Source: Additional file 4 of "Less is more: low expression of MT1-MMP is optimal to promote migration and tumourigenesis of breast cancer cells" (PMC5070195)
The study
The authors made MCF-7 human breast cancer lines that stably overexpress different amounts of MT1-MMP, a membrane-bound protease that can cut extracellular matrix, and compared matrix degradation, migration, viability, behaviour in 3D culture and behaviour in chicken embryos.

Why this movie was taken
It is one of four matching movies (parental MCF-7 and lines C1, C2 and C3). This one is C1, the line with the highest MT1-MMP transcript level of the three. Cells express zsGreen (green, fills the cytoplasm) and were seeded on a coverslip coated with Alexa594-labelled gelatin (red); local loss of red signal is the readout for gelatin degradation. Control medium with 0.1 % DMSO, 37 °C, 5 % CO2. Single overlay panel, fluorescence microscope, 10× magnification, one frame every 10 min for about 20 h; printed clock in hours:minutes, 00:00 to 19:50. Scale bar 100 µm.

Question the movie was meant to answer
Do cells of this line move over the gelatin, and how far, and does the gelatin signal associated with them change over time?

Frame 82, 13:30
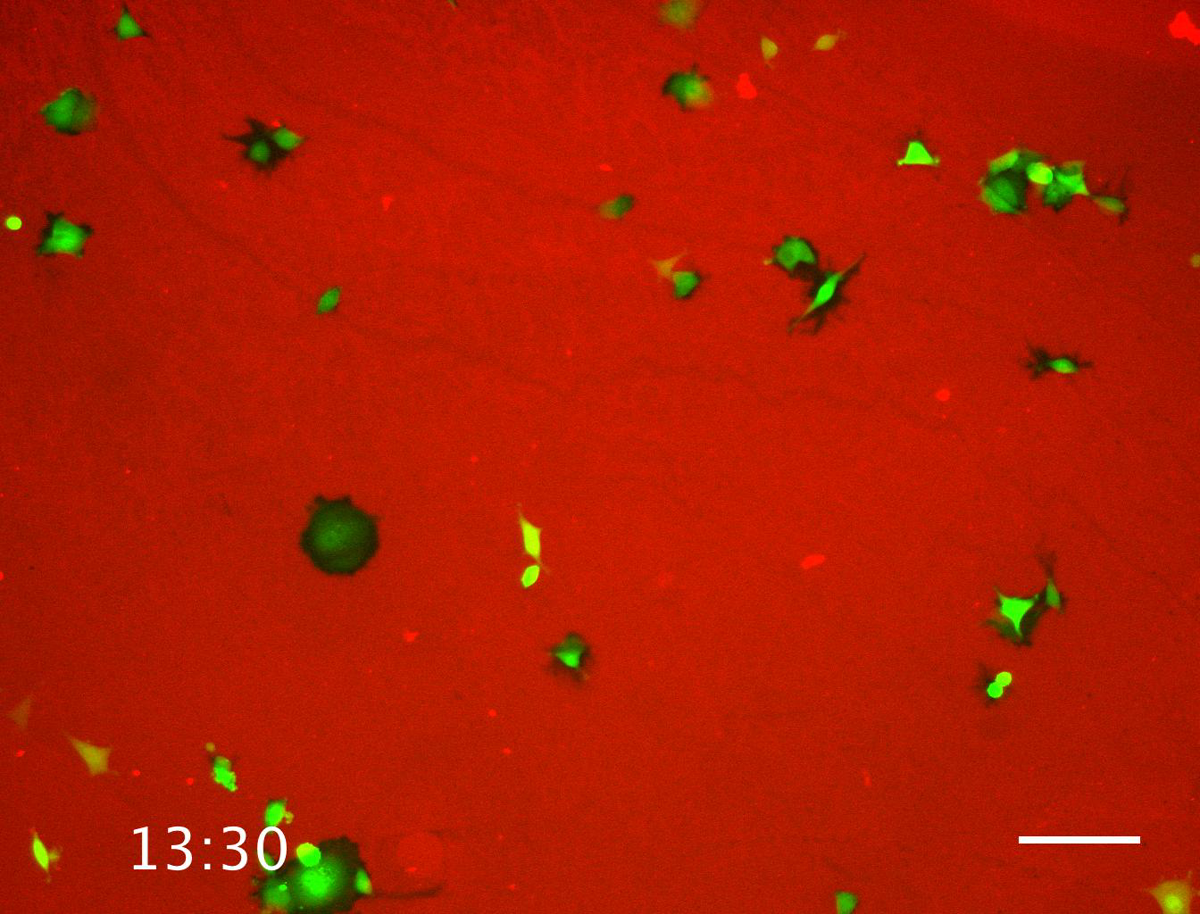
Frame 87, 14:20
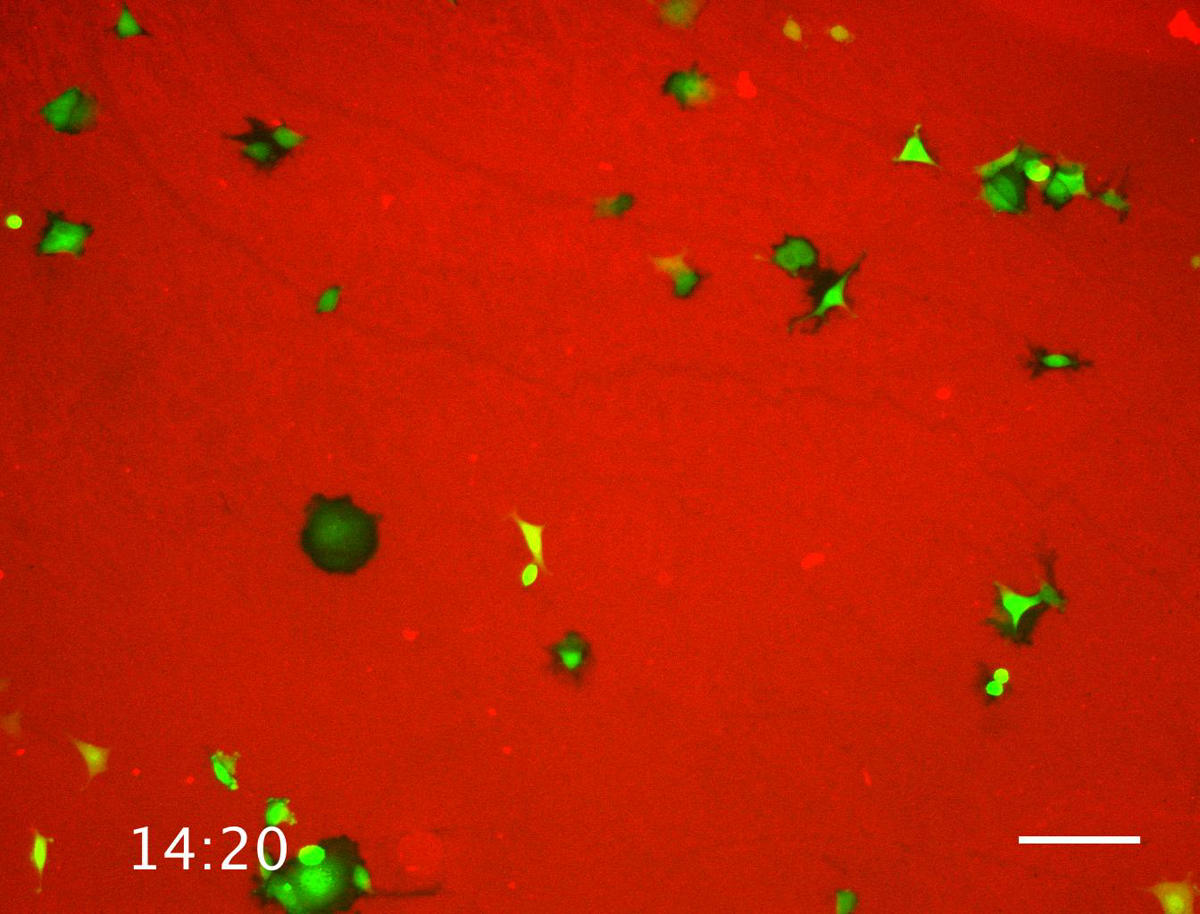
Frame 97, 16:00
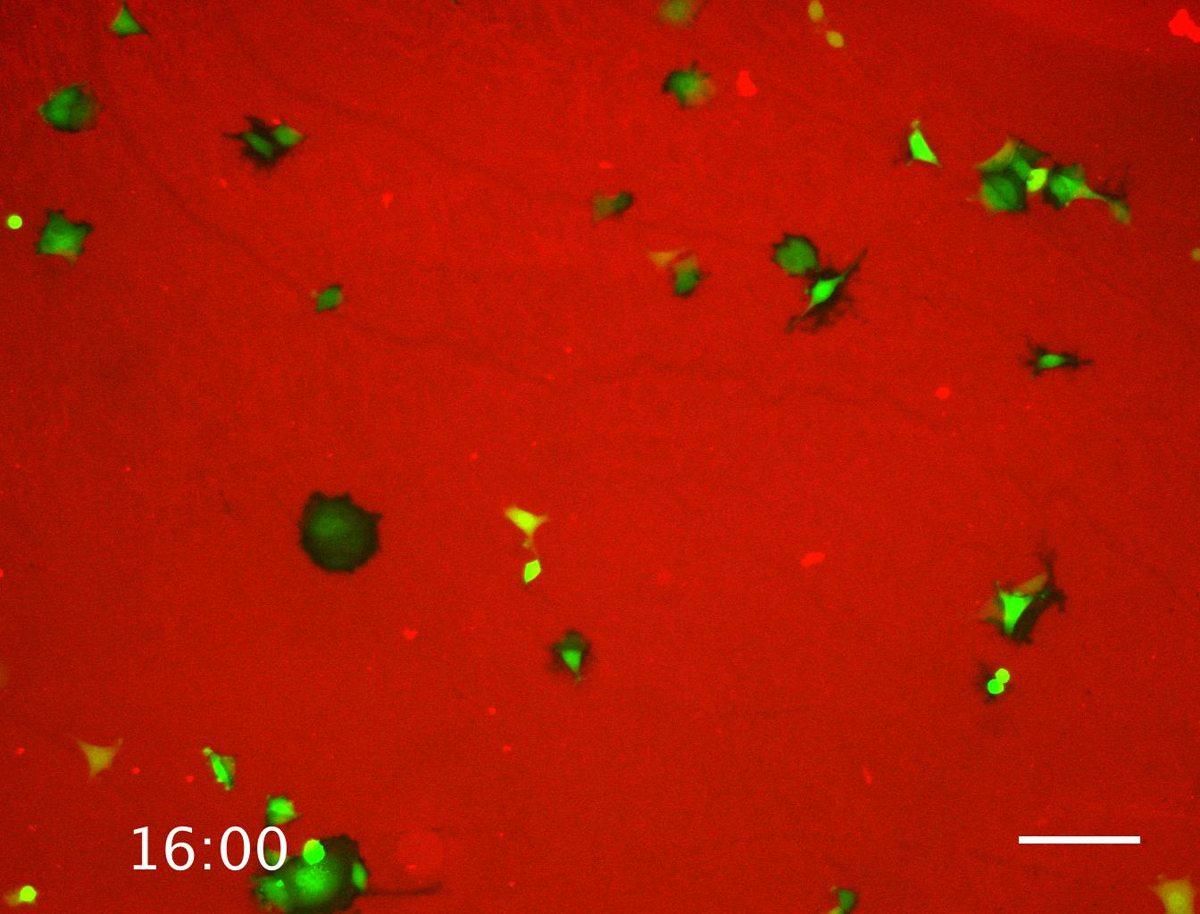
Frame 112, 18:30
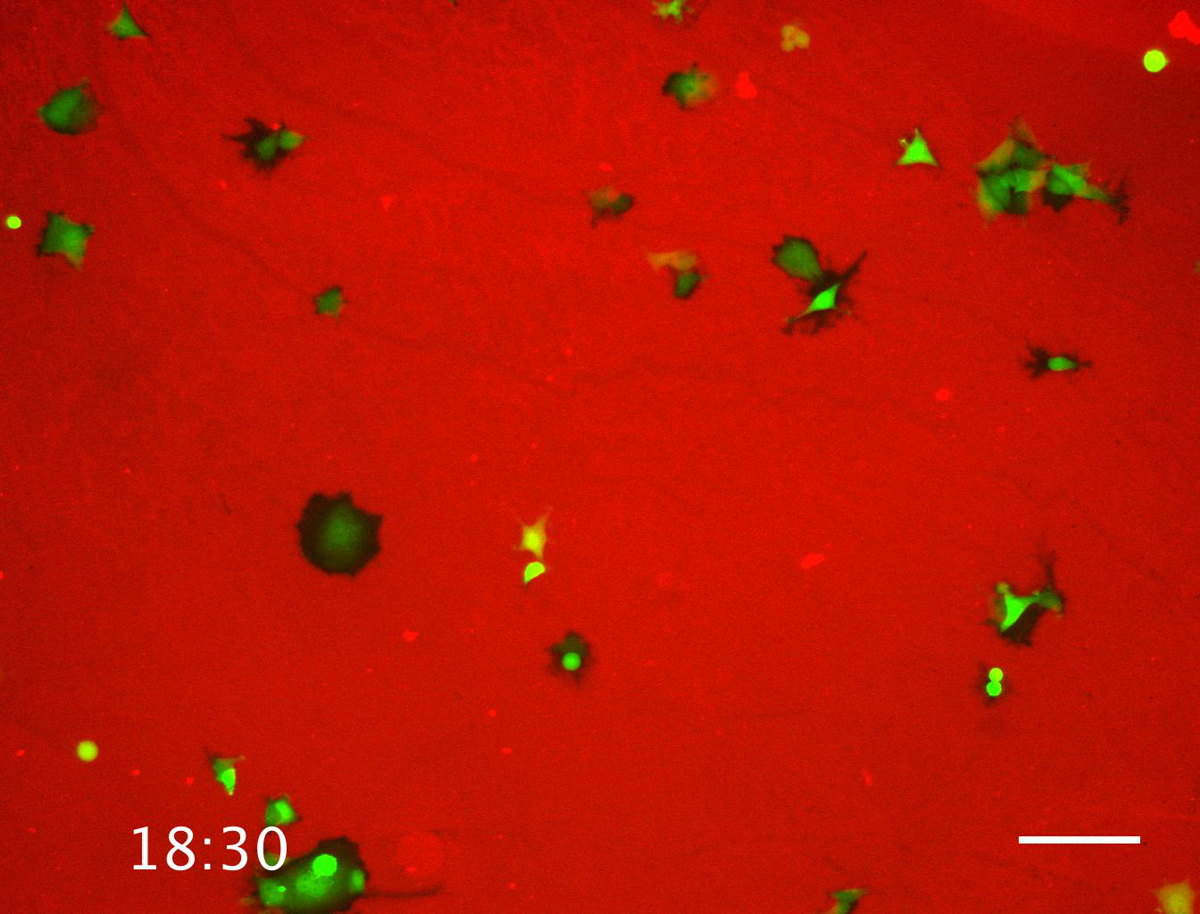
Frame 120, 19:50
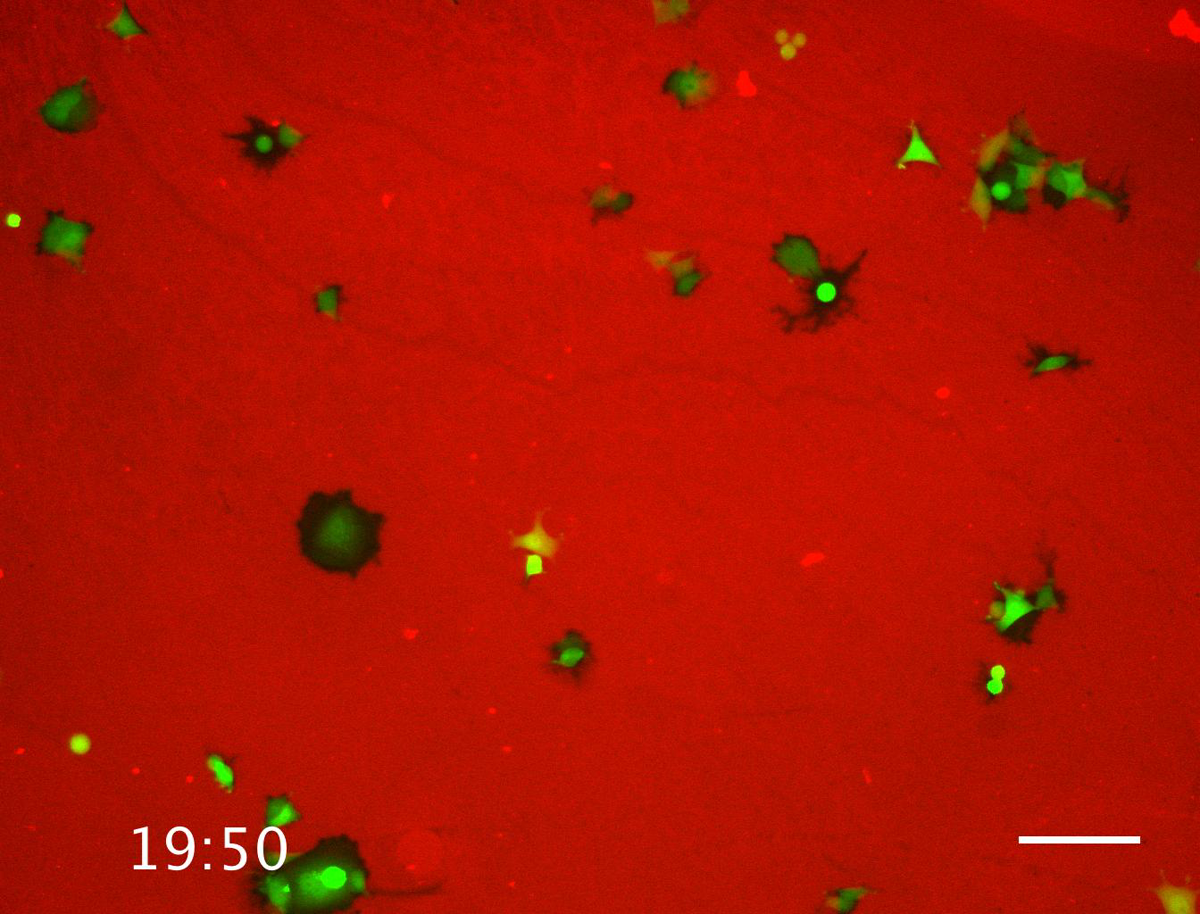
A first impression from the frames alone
A late protrusion stays on intact gelatin for hours, while early protrusions cleared it within tens of minutes. Seen: from about 14:40 a new lobe of this group extends past the old cleared edge. zsGreen overlaps gelatin that still gives signal there, and most of the lobe keeps that overlap to 19:50. In the first 90 minutes other cells cleared freshly contacted gelatin within about 10 to 40 minutes. Smaller lobes with the same overlap appear late at the edge of the aggregate-side pair, on the small cell near the crease and in the upper-right group. Inference: the later slowing may include a loss of degradation per contact (less surface MT1-MMP, TIMP build-up, inhibition after division, or a non-degrading daughter) and not only slower spreading. The notes treat the slowing as a loss of spreading.

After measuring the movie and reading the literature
Late cell protrusions clear gelatin more slowly
In one movie of breast cancer cells carrying extra MT1-MMP, 39 of 54 early protrusions but only 4 of 56 late ones cleared about 40 % or more of the labelled gelatin beneath them within some 2.7 hours; the cause is untested.

What was not tested comes first: surface protease, TIMP-2, a medium change, true contact height and replicate C1 fields are all missing, and support at the level of independent cell territories is borderline.

The late lobe itself is real. On the lower edge of the square group, green cytoplasm passes the old cleared border at frames 86-89 and remains. The gelatin beneath is partly lost: signal falls from 0.95 to 0.70 in about five hours, evenly along the lobe, with 0 of 120 pixels reaching half loss. Parental and C3 cells cause no loss in the same measurement, so the drop is not an overlap effect.

The first reader's comparison is too strong. Clearing in 10-40 minutes fits few cells; the pooled early median is about three hours. Within the target cell, 5 of 6 lobes from frames 30-41 half-cleared in 1.2-2.2 h, 3 of 3 from frames 44-52 took 2.7-4.7 h, and 0 of 7 from frame 54 onward did so, though the last had short follow-up. The two earliest lobes were not fast, so the series is not smooth. Division came at frames 64-66, after slowing began. The slow pre-division lobes lay on the same margin as the late lobe, so a locally resistant coat is possible there.

Across this field, 39 of 54 early, 11 of 36 middle and 4 of 56 late lobes fell below 0.6 of their signal in about 2.7 h. The difference remains after matching zsGreen brightness (33 of 46 versus 4 of 46) and after dropping the first two hours, and within-territory shuffling never matched it in 1000 trials. Against this, lobes of a territory are not independent: 8 of 11 territories slow (p 0.067), three reverse, and without the three largest the permutation p is 0.114. Pixel-weighted pairs show only 4 of 7 slower (p 0.11). Thin early lamellae that act before green is visible would exaggerate the effect, and changing cell membership in the large groups may add to it.

C2 does not confirm it: 5 of 15 early and 0 of 20 late lobes cleared, but permutation p is 0.11 and slopes centre near zero, while one C2 group clears much new ground after 14 h. Late clearing is therefore possible in the matched assay.

So slower loss per contact is seen in one C1 field; its cause is inference. The source paper plots only the cumulative percentage of degrading cells (Fig. 6c) and a schematic without time. The nearest known result, TIMP-2 limiting MT1-MMP within seconds, does not cover hours. The search was small.

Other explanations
1) Division or non-degrading daughter. For: the late lobe follows the 10:30-10:50 division. Against: slowing already at frames 44-55 in the same cell (1 cell). As sole cause in that cell about 0.1; division history of other cells was not scored.
2) Late lobes lifted or loosely attached. For: loss only partial; z position unknown at 10x. Against: red falls steadily in all thirds of the lobe. Contribution about 0.3.
3) Detection bias: thin early lamellae act before zsGreen crosses threshold; late ground is selected for being uncleared. For: a check shows a cleared rim with little green. Against: trend persists with zsGreen 30-90 in both periods and at three thresholds, though brightness does not measure thin lamellae. Inflates the size about 0.6; sole cause about 0.2.
4) Local coat resistance on the south margin. For: pre-division lobes at frames 54-55 on that margin also failed; a faint smudge lies just south. Against: slowing elsewhere in the field. Could explain this one lobe, about 0.3.
5) Dish-wide inhibitor build-up or coat ageing. For: field-wide direction, weak same direction in C2. Against: one C2 group clears a new area at 14-20 h, but different dish and line. About 0.2.
6) Change of cells making late contacts (weak degraders and newcomers near old holes). For: dropping territories 5, 14, 19 weakens the trend (p 0.114); territory 5 is a growing aggregate and territory 14 a changing pair. Against: target cell series. About 0.35 contribution.
7) Display, compression or bleaching. Against: local normalisation and parental/C3 baselines. Under 0.05.

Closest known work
Nearest opened: PMC3667784. TIMP-2 quickly inactivates newly inserted MT1-MMP, giving a transient and then a steady state; time to half degradation rises with TIMP-2. Same: self-limiting MT1-MMP, half-loss readout. Differs: seconds, invadopodia, then stable activity. What is left as new: an hours-long fall in loss per new protrusion, in one field, mechanism unknown.
PMC3325185 (opened): half-degradation time rises when MT1-MMP turnover falls. Differs: simulated turnover and inhibitors, not hours after plating.
PMC13105138 preprint (opened): degradation depends on cell-cycle phase (G2 high, G1 low in early E/M 4T1). Differs: other cells, no per-contact delay; in our one target cell slowing precedes division.
PMC10006204 (not opened, abstract): invasion-migration switching in melanoma.
PMC4103095 (not opened, abstract): automated live invadopodia measurement.
PMC5070195 (source, opened): cumulative percent of degrading cells only.

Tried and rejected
Pixel Kaplan-Meier showed a strong decline but mixed in floating and non-degrading cells. Unfiltered early/late pairs took pixels of the free round neighbour (x 34) for the target territory and gave no difference there (0.80 versus 0.79); distance-filtered pairs gave 0.56 versus 0.79 but still only 4 of 7 territories slower. Rejected: 'no degradation late' (red falls to 0.70); '10-40 min' as the general early standard; division as sole cause in the target cell. Withdrawn from the first report: '0 of 20 late lobes' (only listed territories); the full late count is 4 of 56 cleared, in territories 3 and 5. A check returned nothing and was redone as checks.

